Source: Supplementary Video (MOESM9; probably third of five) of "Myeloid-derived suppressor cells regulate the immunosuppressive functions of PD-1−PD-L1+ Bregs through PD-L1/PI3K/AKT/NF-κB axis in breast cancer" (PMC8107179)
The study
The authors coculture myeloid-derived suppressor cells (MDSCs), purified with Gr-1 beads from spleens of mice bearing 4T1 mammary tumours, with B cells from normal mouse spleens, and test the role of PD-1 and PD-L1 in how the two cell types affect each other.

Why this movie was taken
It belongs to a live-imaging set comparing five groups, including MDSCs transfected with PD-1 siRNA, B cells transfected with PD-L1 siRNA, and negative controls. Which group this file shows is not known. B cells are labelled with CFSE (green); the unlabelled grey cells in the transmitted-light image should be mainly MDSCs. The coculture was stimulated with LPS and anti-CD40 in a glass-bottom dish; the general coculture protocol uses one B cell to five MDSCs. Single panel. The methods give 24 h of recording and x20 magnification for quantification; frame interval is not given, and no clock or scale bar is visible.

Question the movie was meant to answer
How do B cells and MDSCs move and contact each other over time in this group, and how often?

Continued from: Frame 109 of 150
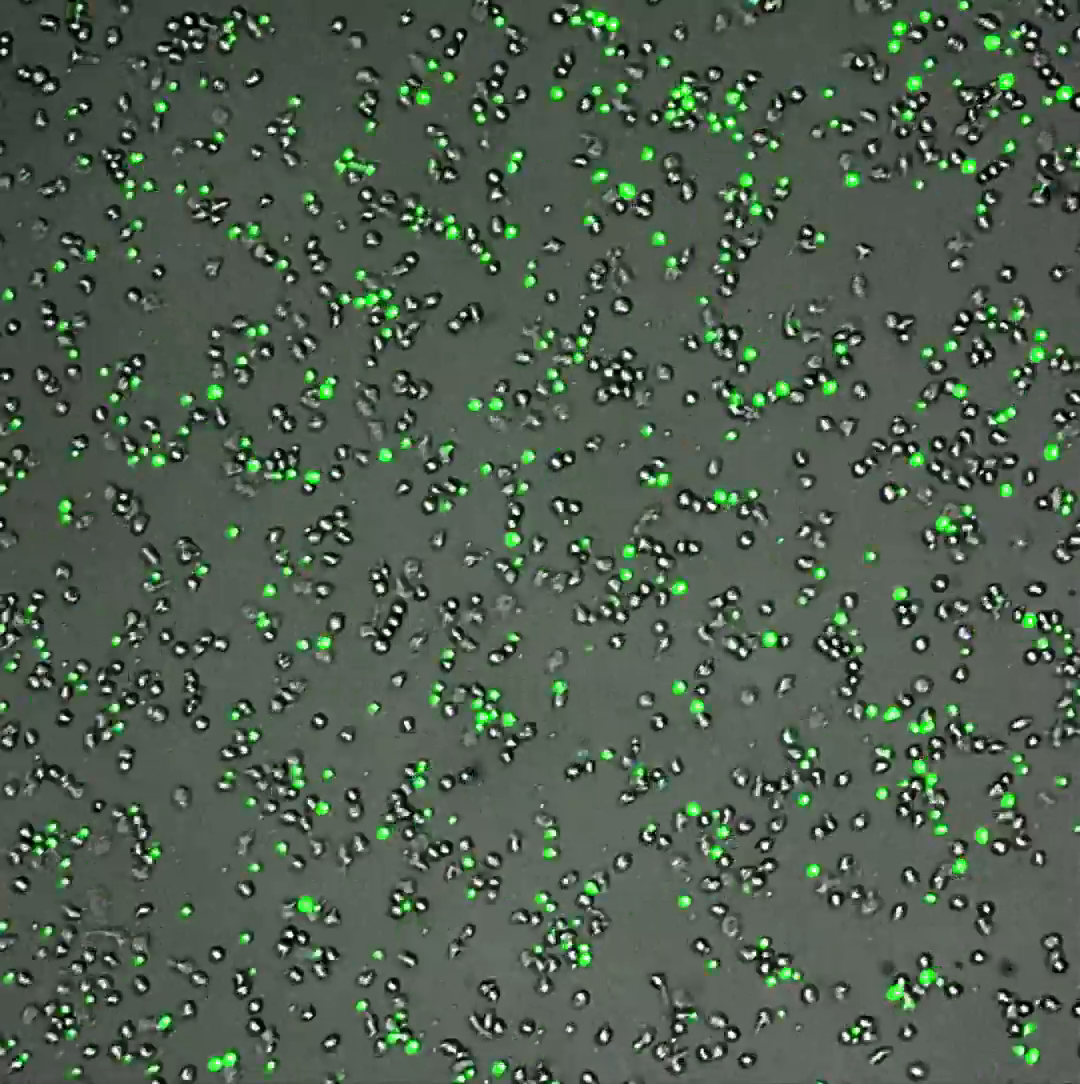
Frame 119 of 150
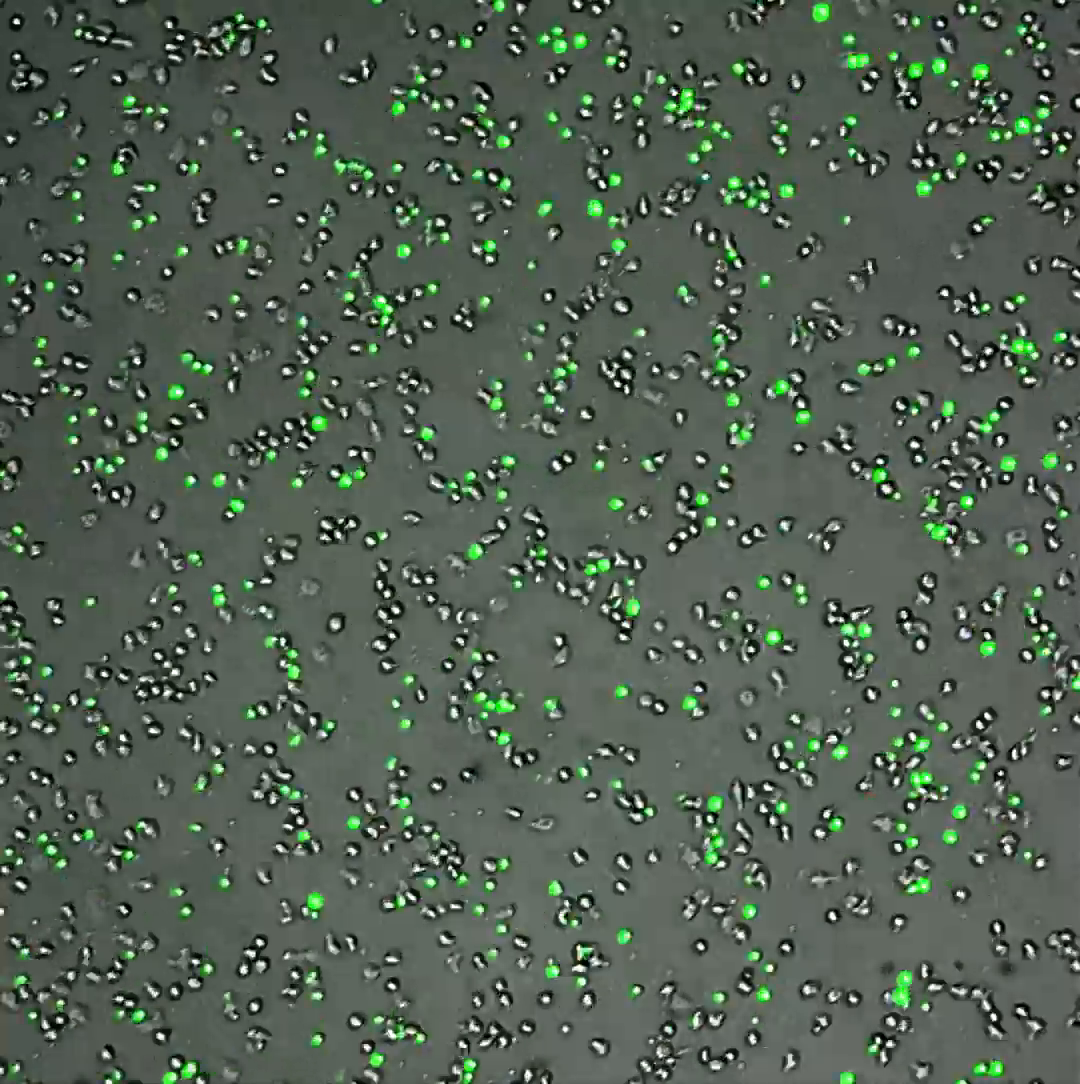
Contact outcome still depends on how firmly each cell is held, and some B cells resist the drift that sweeps others away. Just below and left of the centre, a B-cell group keeps its place through two displacements while rearranging from a clump into a row, so staying put is not confined to myeloid cells.

Right of and below the centre, a B-cell pair splits: the upper partner is swept left while the lower barely moves beside unlabelled cells, so its attachment to them or to the glass probably beat the B-B bond. Farther right, a lone B cell drifts left and downward onto a column of probable MDSCs and ends touching a B cell already there, a capture built up over both displacements. The two large B cells near the lower right close further and now touch, so this doublet is not division.

The mixed cluster near the bottom centre opens, while the myeloid pack above and right of the centre stays together.

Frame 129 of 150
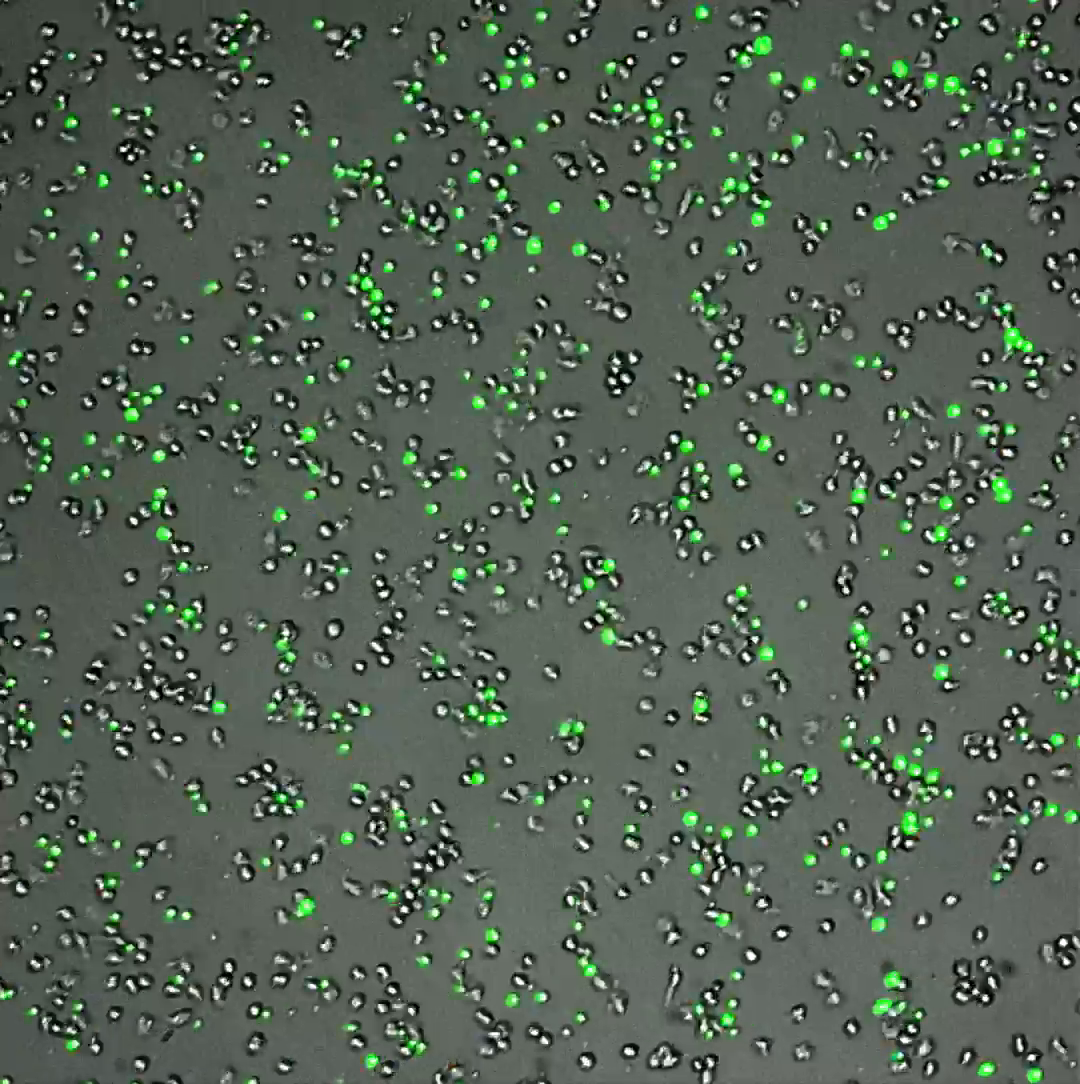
Drifting B cells are again captured by slower ones, and some captures now outlast further pulling, so these contacts probably involve real adhesion. Toward the right edge, a large B cell closes on a slower neighbour, touches it side by side, then swings beneath without letting go. Just below the centre, two separate B cells also meet beside an unlabelled cell. Both doublets come from separate cells, not division.

Probable MDSCs are meanwhile aggregating on their own. Well below and left of the centre, unlabelled cells that had been strung in a loose line gather into two groups, then link into one thick strand. The nearby B cells lie at its margin, not inside it. Inward movement of cells that the drift barely carries suggests myeloid crawling and adhesion.

The B cell last seen reaching a column of probable MDSCs right of centre appears retained as B cells there go from side by side to stacked. Retention is still conditional: the two large B cells near the lower right part after touching, though both stay near unlabelled cells, and a B-cell clump in the upper right-centre scatters. The compact myeloid pack above and right of the centre stays put, while PD-1/PD-L1 involvement remains unseen.

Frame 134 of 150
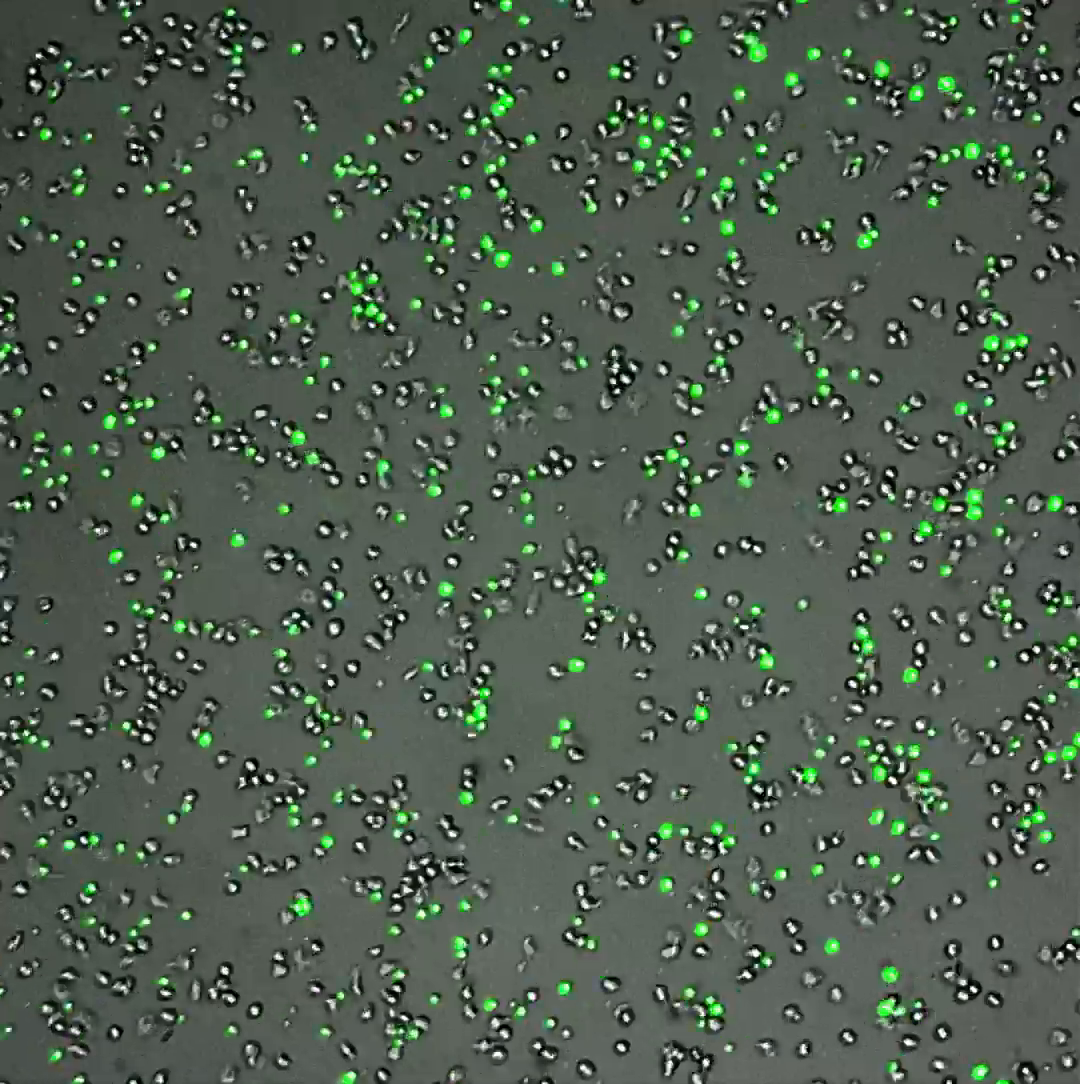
Myeloid aggregation and B-cell retention both continue under another leftward, downward displacement of B cells. Well below and left of the centre, the strand of unlabelled cells draws into a compact mass of about a dozen or more, the largest myeloid group so far, with B cells at its rim. A compact group of probable MDSCs near the lower right edge opens at the same time, although the pack above and right of the centre holds. Myeloid cohesion is therefore not uniform, possibly because only some groups are anchored to the dish.

B cells remain held in some contacts. The stacked large B-cell pair toward the right edge moves as a unit and closes on two slower B cells, strengthening the case that its bond is real. The pair just below the centre turns toward a stacked arrangement beside its probable MDSC neighbour, and the B-cell group below and left of the centre shifts from a row to a column without dispersing. A large B cell below the centre leaves its unlabelled neighbours and ends alone.

B cells farther right still hold a column with unlabelled cells. The single-step rearrangement gives no contact durations, and division is not convincing.

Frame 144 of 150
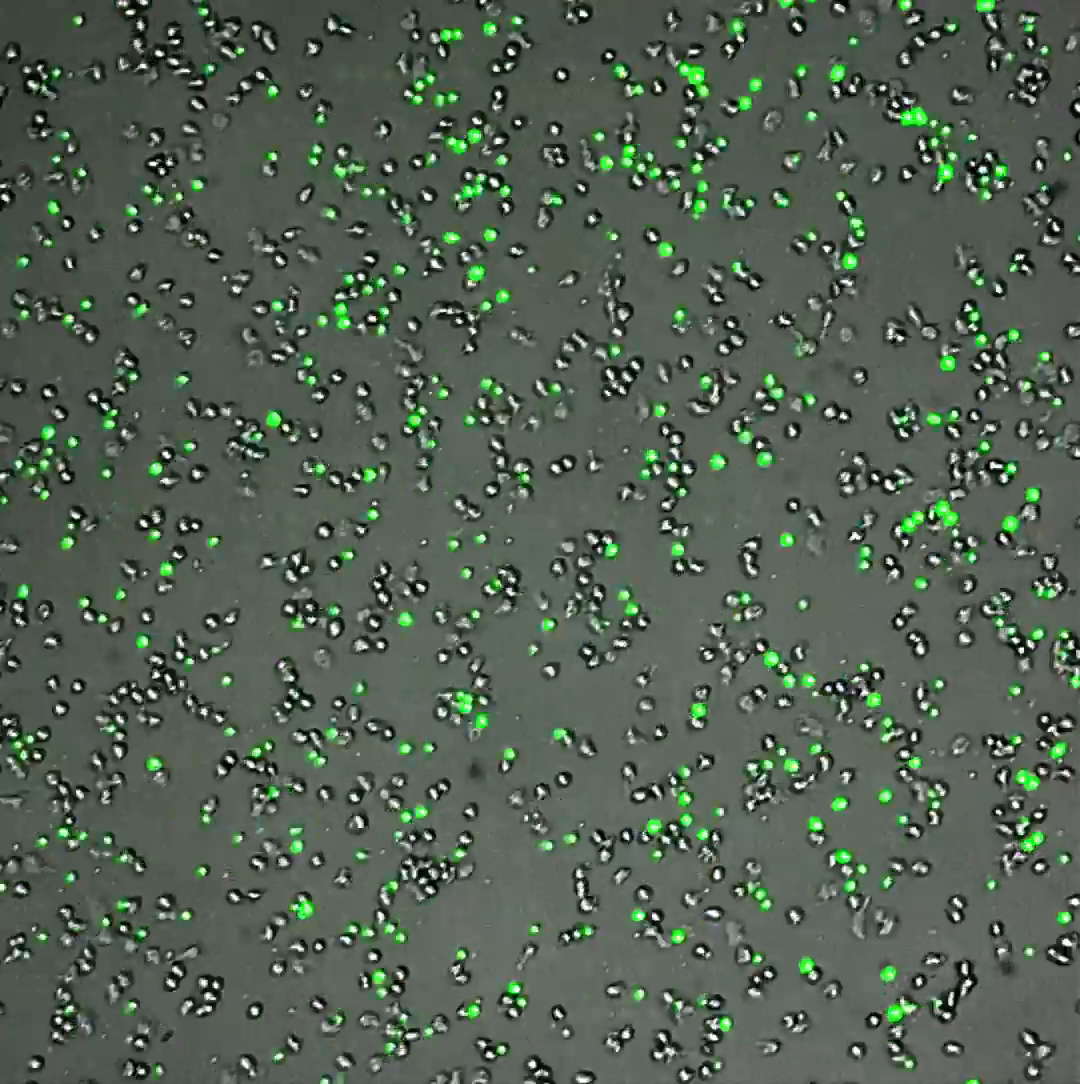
A contact's outcome still depends on the balance between adhesion and drift: one B-cell group grows while other bonds give way. Toward the right edge, the stacked large B-cell pair reaches the two slower B cells it was approaching. The four line up in a diagonal string, then bend into a clump and stay together through the second displacement, which strengthens the case for adhesion.

B-MDSC contact is lost and gained at one site. I described B cells farther right as holding a column with unlabelled cells, but two of them are swept left onto a stationary B cell, so that retention was temporary. A large, previously lone B cell reaches the unlabelled cells left behind, probably MDSCs, and is still beside them after the next step. The pair just below the centre also appears to part, with one B cell staying by its unlabelled neighbour.

The large unlabelled mass below and left of the centre stays compact through both displacements, and the myeloid pack above and right of the centre holds. B cells pass along the edges of the large mass without visibly entering it. No division is convincing.

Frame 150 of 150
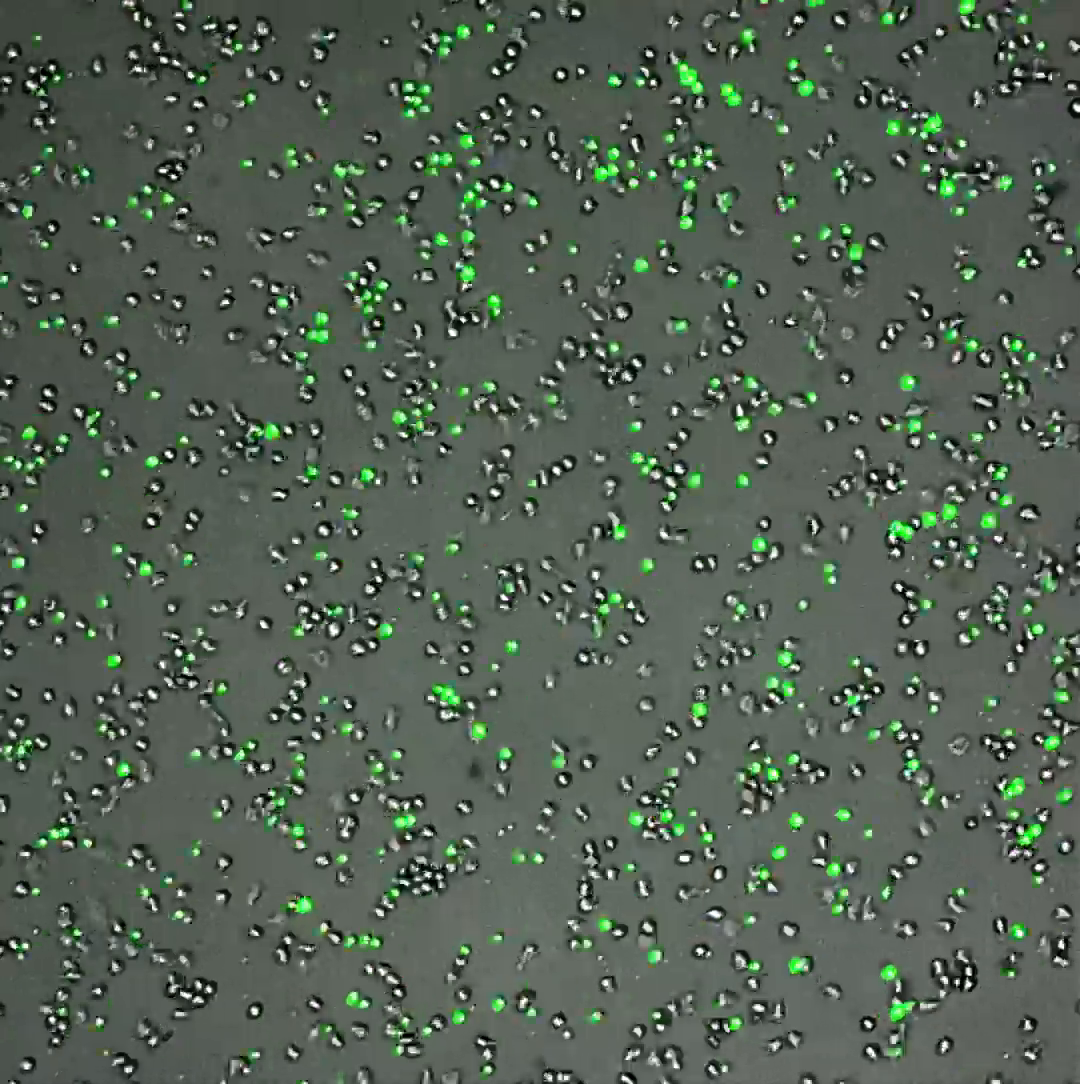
The coculture ends as it has behaved throughout: drift moves B cells onto and off their neighbours, while most probable MDSCs stay where they are or shift only a little. One further displacement opens the B-cell clump toward the right edge into a gapped row, with a touching pair at one end. Its members remain neighbours, but my case for firm adhesion there is weaker. Below and left of the centre, the long-held B-cell group also gives way: most members shift left while one large B cell stays near its place.

Contacts with probable MDSCs form as well. Right of centre, a lone B cell drifts left and downward onto a mixed column and touches unlabelled cells. Near the lower right, a chain of unlabelled cells folds into a compact pack. The pack above and right of the centre and the larger mass below and left of it both remain, so the most lasting groups are myeloid.

No division is convincing. Encounters are frequent and mostly reversible, but without the group identity or a PD-1/PD-L1 reporter, this movie cannot say whether that pathway sets their strength.

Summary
CFSE-labelled B cells and unlabelled cells, mainly MDSCs, share the dish but move differently. From the first displacement, many B cells shift together leftward and soon downward, by about 1.4 body lengths when they move. Of the isolated B cells that could be matched between images, about 37% follow this drift, against about 4% of isolated unlabelled cells. Unlabelled cells instead stay put or move less than a body length in nearly all directions, as adherent, crawling myeloid cells would. Because these neighbours hold their places, a moving stage does not explain the drift; loosely attached B cells in a weak current or on a tilt is the likeliest cause, and directed B-cell movement is not excluded. Slower cells catch passing ones: around frame 44, four B cells gather just above the centre, repack at frames 49–54 and loosen by 64. The unlabelled pack above and right of the centre starts as about three cells at frame 1, reaches about eight or nine by 109, and lasts to the end. A second, larger mass assembles below and left of the centre from frame 119, is compact by 138 and persists to 150. The upper-left B cell holds until frame 103 and is gone by 108. The count of CFSE bodies stays near 300 and their size does not change; CFSE dims gradually, which fits bleaching or compression better than division. Times are frame numbers only.

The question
Partly. About two-thirds of B cells (61–69% in sampled images) have an unlabelled cell within roughly one body length, with no trend over the movie; this is closeness in a crowded dish, not proof of adhesion. Contact does seem to slow B cells: large B cells with no neighbours advance about 13 pixels along the drift per image, against 7–9 for those beside unlabelled cells (a cell is about 17 pixels), although crowding alone could do this. B–B closeness is near chance level. Capture of B cells is seen at frames 44, 119 and 144, retention beside unlabelled cells at 109 and 129, and loss at 64, 89 and 144. The 150 frames hold only 31 distinct images, each shown for about five frames; if they cover the stated 24 h they are about 48 minutes apart, so brief contacts are missed and durations are unresolved. Three of the four companion files show larger compact clusters than this one, but their groups are not named either. One file of unknown group cannot show a PD-1 or PD-L1 effect.

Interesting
1. Some probable MDSCs form durable, growing packs (above and right of the centre, frames 1–150; below and left, frames 119–150), while another opens at 134. Myeloid homotypic adhesion, perhaps through integrins, could limit the surface available to B cells. Confidence is high for persistence and low for mechanism. Label Gr-1 subsets and block CD11b or LFA-1, scoring pack lifetime.

2. B cells drift while MDSCs do not (frames 1–150), so many encounters are probably passive on the B-cell side and active on the myeloid side. Contact counts could then reflect flow and attachment as much as PD-1/PD-L1. Confidence is high for the difference and moderate for its cause. Add inert beads, image every 30 seconds, and subtract bead motion from cell tracks.

3. One compact myeloid group climbs about three to four body lengths against the B-cell drift (frames 74–99) without dispersing. This suggests collective crawling; single neutrophils are known to crawl against flow on endothelium (PMC10503216). Confidence is moderate, because it is one group followed over five displacements. Track nuclei-labelled MDSCs at short intervals, and repeat with β2-integrin blockade.

